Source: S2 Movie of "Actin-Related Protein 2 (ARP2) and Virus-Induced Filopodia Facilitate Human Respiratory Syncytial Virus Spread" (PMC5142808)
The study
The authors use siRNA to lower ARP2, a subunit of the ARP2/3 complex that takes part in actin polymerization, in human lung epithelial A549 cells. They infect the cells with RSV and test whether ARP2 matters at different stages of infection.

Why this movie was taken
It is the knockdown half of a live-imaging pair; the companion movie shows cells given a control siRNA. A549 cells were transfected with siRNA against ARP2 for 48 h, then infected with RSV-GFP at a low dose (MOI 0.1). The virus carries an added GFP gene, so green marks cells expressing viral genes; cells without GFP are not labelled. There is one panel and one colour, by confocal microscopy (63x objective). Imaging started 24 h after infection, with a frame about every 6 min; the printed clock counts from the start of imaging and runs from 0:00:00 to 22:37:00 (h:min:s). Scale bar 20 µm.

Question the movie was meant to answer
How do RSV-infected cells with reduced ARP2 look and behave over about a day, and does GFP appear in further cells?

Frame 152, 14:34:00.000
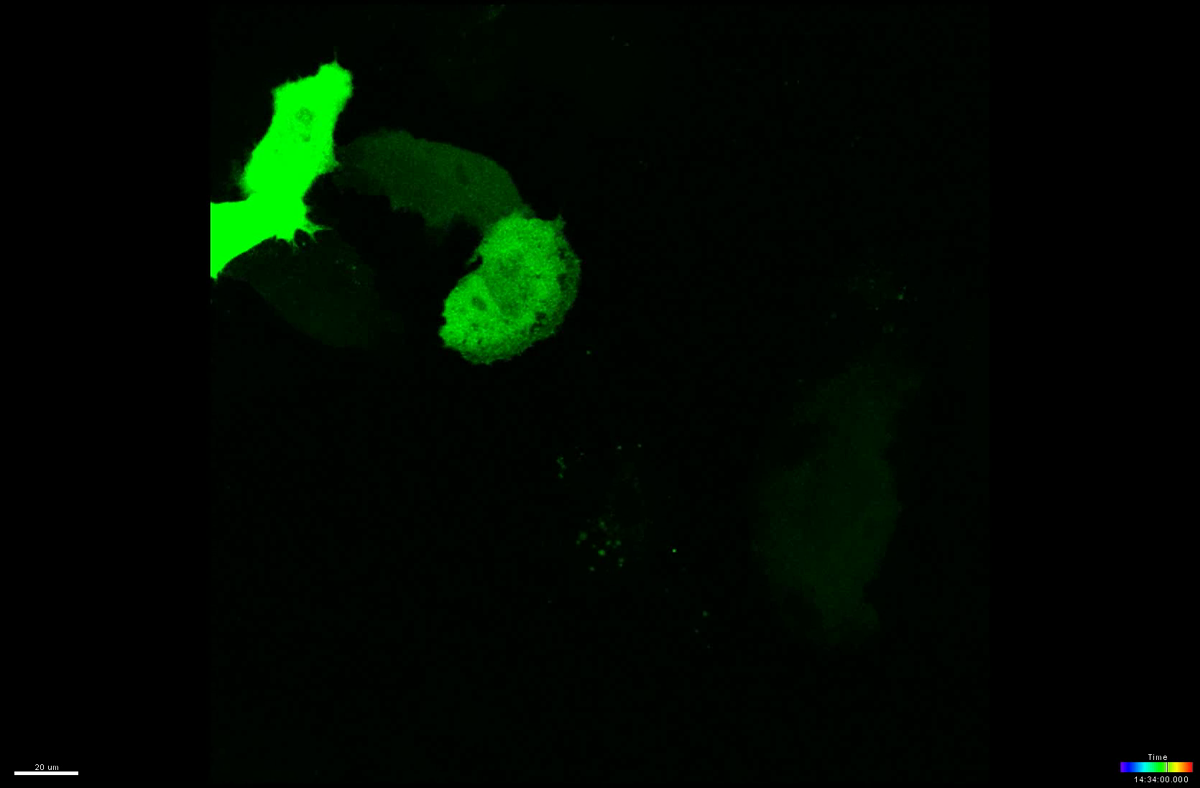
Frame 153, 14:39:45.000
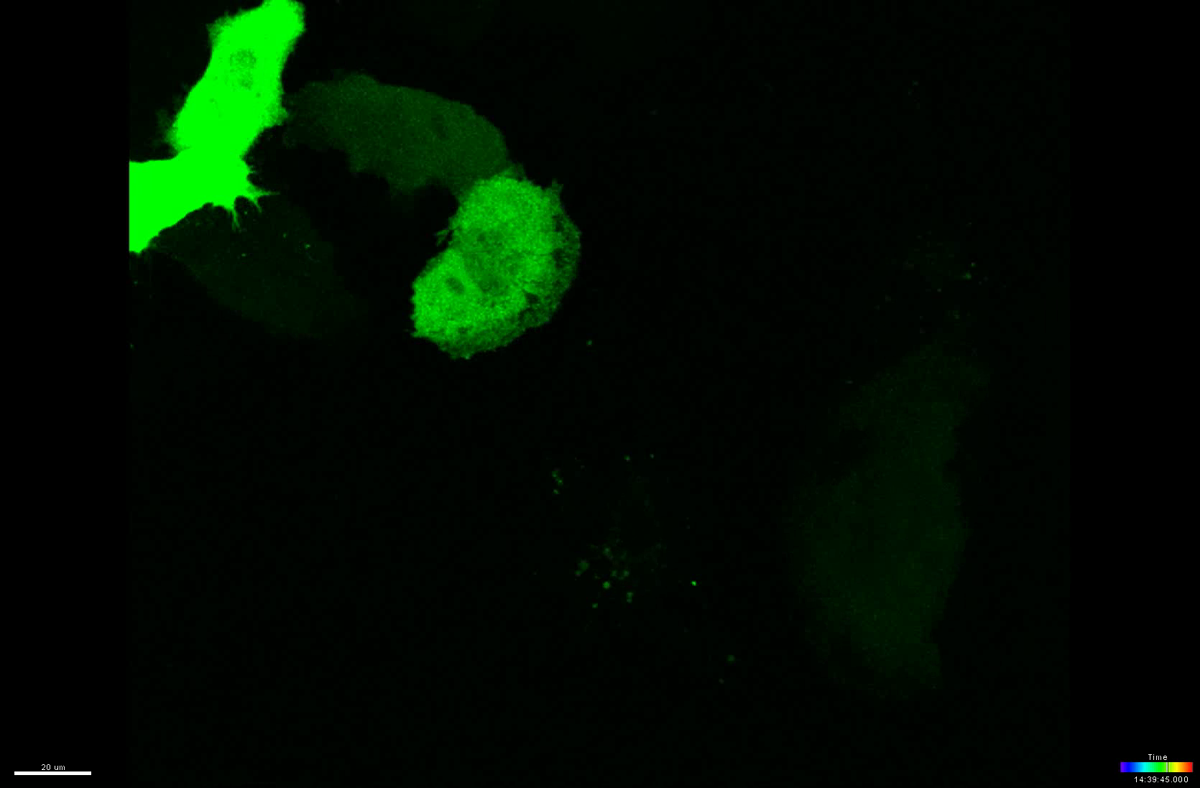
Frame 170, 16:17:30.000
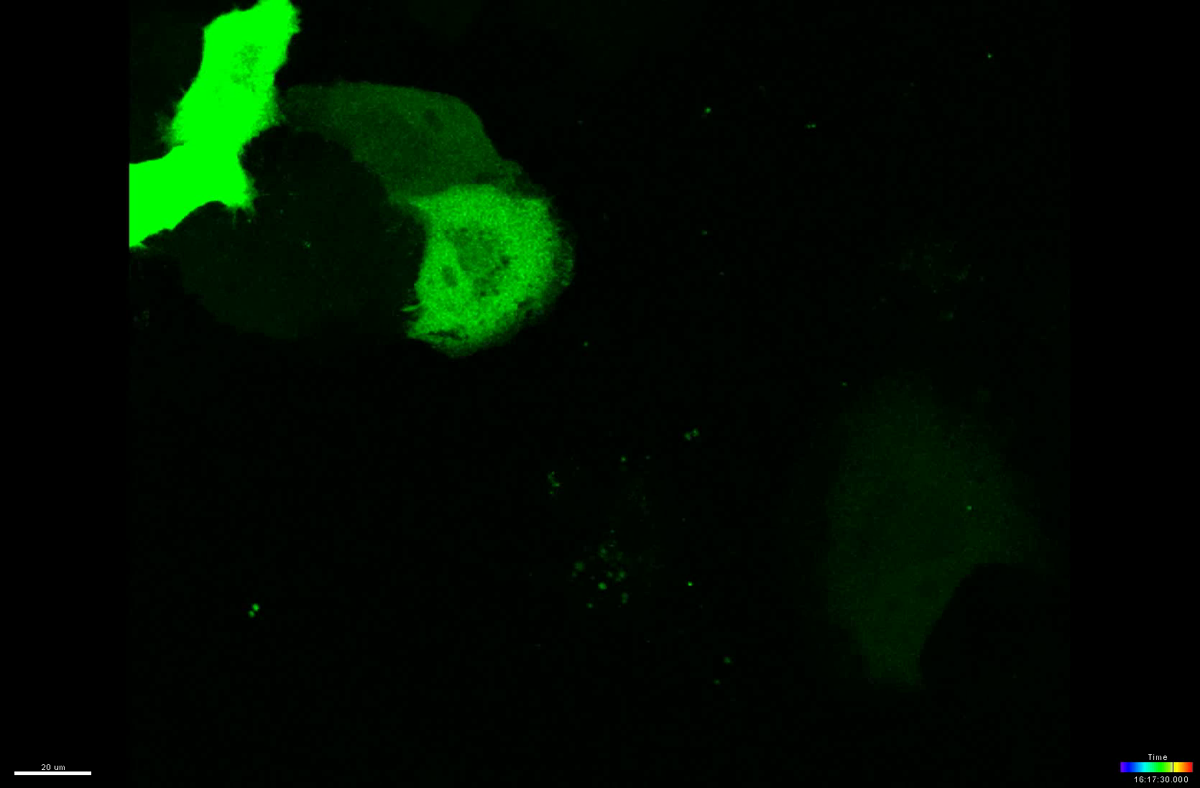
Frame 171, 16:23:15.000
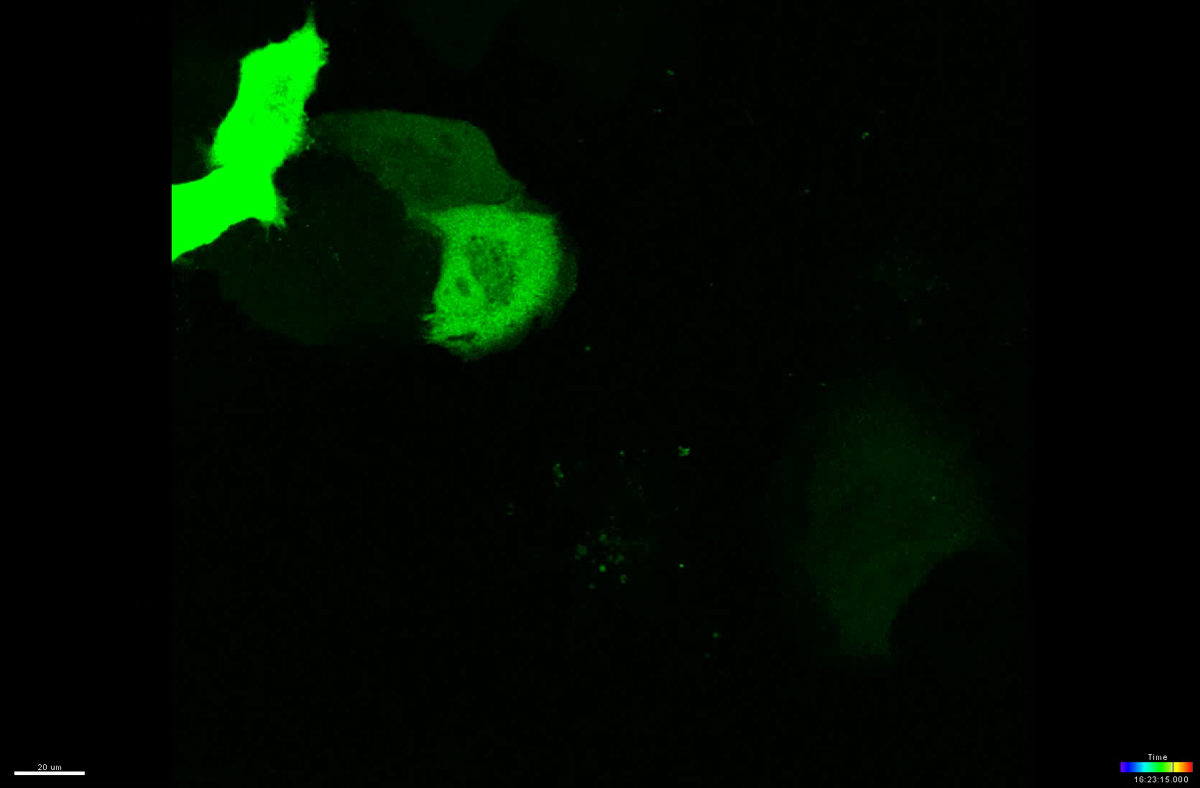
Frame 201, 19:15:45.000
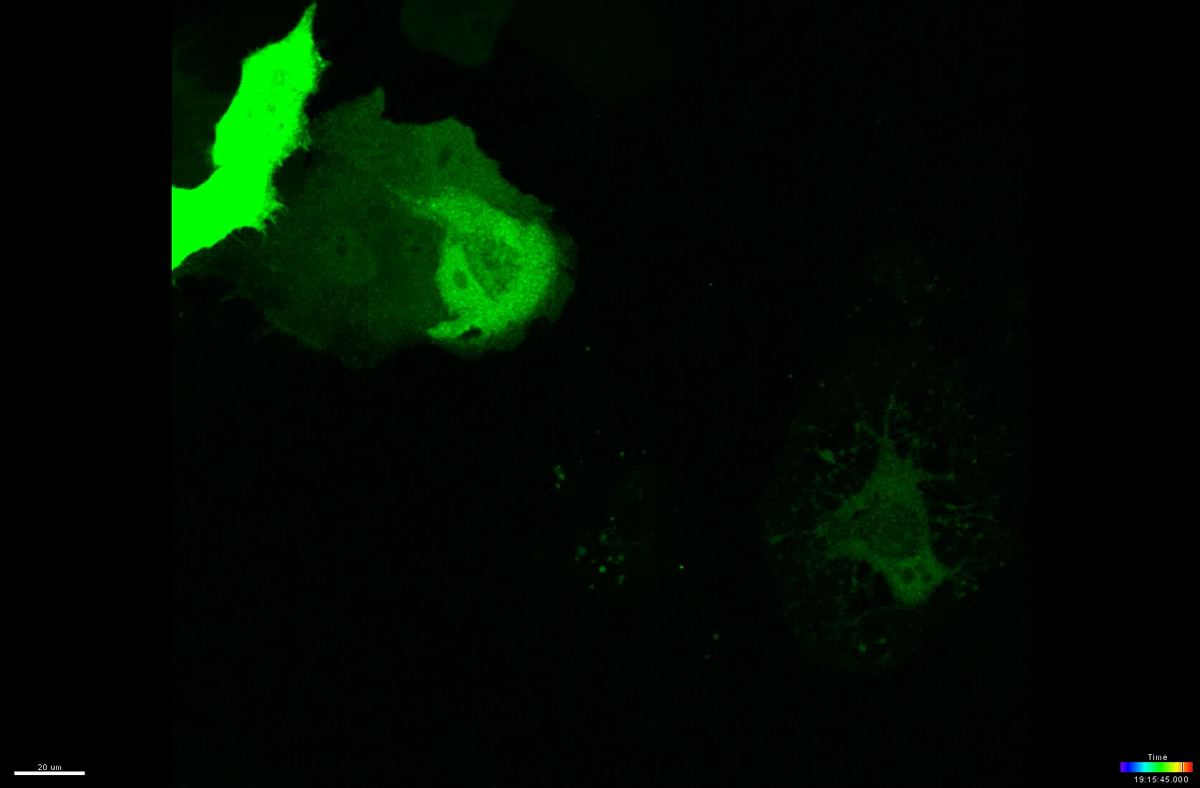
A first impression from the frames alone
Weak GFP suddenly fills the outline of an apparently occupied dark gap, and pale nuclei later share the area. Seen: at about frames 159-161 the newly positive oval cell dims while GFP fills the neighbouring dark gap, with total signal nearly conserved according to the notes. Two pale nuclei later appear in the area. The gap was already bordered by scalloped edges and the hollowed flank of the surrounding cells, as if an unlabelled cell sat there, and the new signal fills that shape. Known: RSV fusion protein can merge cells. Inference: an early infected, still dim cell fused with an uninfected one, diluting its GFP. Such an event would make a GFP-positive area grow without new virus entry. Fast spreading of one binucleate cell remains possible.

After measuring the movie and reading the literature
Weak infected cell abruptly fuses with unlabelled neighbour
In one event, a faintly green RSV-infected cell in an ARP2-lowered culture lost about a third of its green signal within minutes while a dark gap beside it turned green, as expected if it had fused with an unseen, unlabelled cell.

The tests that would settle this, a membrane and nuclear label, photobleaching and a fusion inhibitor, are not in this movie, and mock movies were not opened. What follows rests on one event.

The first reader saw something real. A weakly green cell sits below a dark gap enclosed by brighter neighbours. The gap stays at background until frame 159. Over frames 160-162 it turns green across its width while the weak cell dims.

The numbers fit one cell sharing its contents. The donor falls from 13.6 to 8.3 grey levels above background and the gap climbs from about 0.8 to 7.4. The sum stays within about 11% of its starting value, or 17% if the donor's earlier rise is projected forward. By frame 168 the halves are equal. At the first step the far side rises at least as much as the near side, so no edge is crawling out of the donor. The far side borders a bright crescent-shaped cell that I failed to measure, so some light from it cannot be excluded. The display rescales at frames 153 and 171, not here, and background and the upper neighbour hold steady.

The main rival is one cell with two nuclei spreading over bare plastic. When nuclei become visible some 2.5 h later, one lies in the donor's old territory and one in the gap's, after correcting for the rescale. Another dark oval in the gap late on leaves the count open. Fusion with an unlabelled cell remains by far the better reading, about 90%.

Of five other movies opened, one repeats it clearly. In S11, also ARP2 knockdown, a bright cell empties within one frame and cells visibly present beforehand turn green. Its total green fell by 43%, and red and blue rose somewhat too, so it supports the reading qualitatively only. S1, the control knockdown, has a suggestive case. Three showed none in the frames sampled. No rate or ARP2 effect can be drawn.

That RSV fusion protein drives this is established knowledge, untested here. The source paper reports, from fixed cells, that ARP2 knockdown does not reduce syncytia. Its account of this movie pair speaks of motility, filopodia and secondary cells turning green, and no passage found mentions fusion there. Reviews describe syncytia as mixing of cytoplasm. This is a measured live instance of a known process.

Its modest value is a caution: in this one case new, dim green area came from sharing existing reporter. Whether that matters for counts of spread is unknown.

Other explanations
1. Fast spreading of one binucleate cell over bare substrate, about 5%. For: bare substrate and an unlabelled cell look alike; nuclei are seen only 2.5 h later. Against: no moving front, the donor's outer outline stays put, and the two nuclei map one to each territory.
2. A narrow open bridge between two cells (cytokinetic bridge, nanotube or MeV-like pore) rather than full fusion, about 3%. For: GFP would also equalise. Against: no boundary is seen between the halves later. A new pore is in any case the first step of fusion.
3. GFP from the bright neighbours, under 2%. For: the gap rose most next to the crescent cell, which was not measured. Against: the weak cell's own loss covers the gain and the upper neighbour does not dip.
4. Focus, gain, compression or splice artefact, under 1%: opposite-sign local changes with steady background and no rescale here.
5. New viral gene expression in the gap cell, under 1%: it would not dim the donor or match it within minutes.

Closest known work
Nearest: PMC5142808 (source; passages and S2 Fig opened). Same virus, cells and knockdown; fixed-cell syncytium counts not reduced by siARP2. What is left: one live event in which a weak reporter is diluted into a neighbour, with numbers.
PMC6023113 (passages opened): review stating that syncytia, RSV's included, come from membrane fusion with cytoplasmic mixing, and that measles-infected cytoplasm suddenly flows into adjacent airway cells. Same kind of event; the sudden flow is for another virus and without ARP2 knockdown.
PMC13712803 (passages opened): RSV-GFP at MOI 0.1 in A549 and other cells; syncytium size at 48 h by endpoint imaging in the passages read.
PMC3749528 (abstract opening only): RSV F on infected cells fuses them with adjacent cells.
PMC5501218 (authors' addendum): not in the open collection.

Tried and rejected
The automated screen for paired rise and fall flagged the event but gave many hits from moving or dying cells and rescales; its counts are not used as rates. S10 frames 174-190 and 4-44: cells moving or rounding, or a gradual rise. S11 frames 198-218: monolayer retraction and movement. S1 frames 76-96: a dying cell overlapping an arriving one. A second fusion with the upper cell in the main movie (boundary fades about frames 200-206): the upper cell did not dim, so not claimed. The dark-versus-fill overlap score and the crescent box in a check were badly placed and are not used.

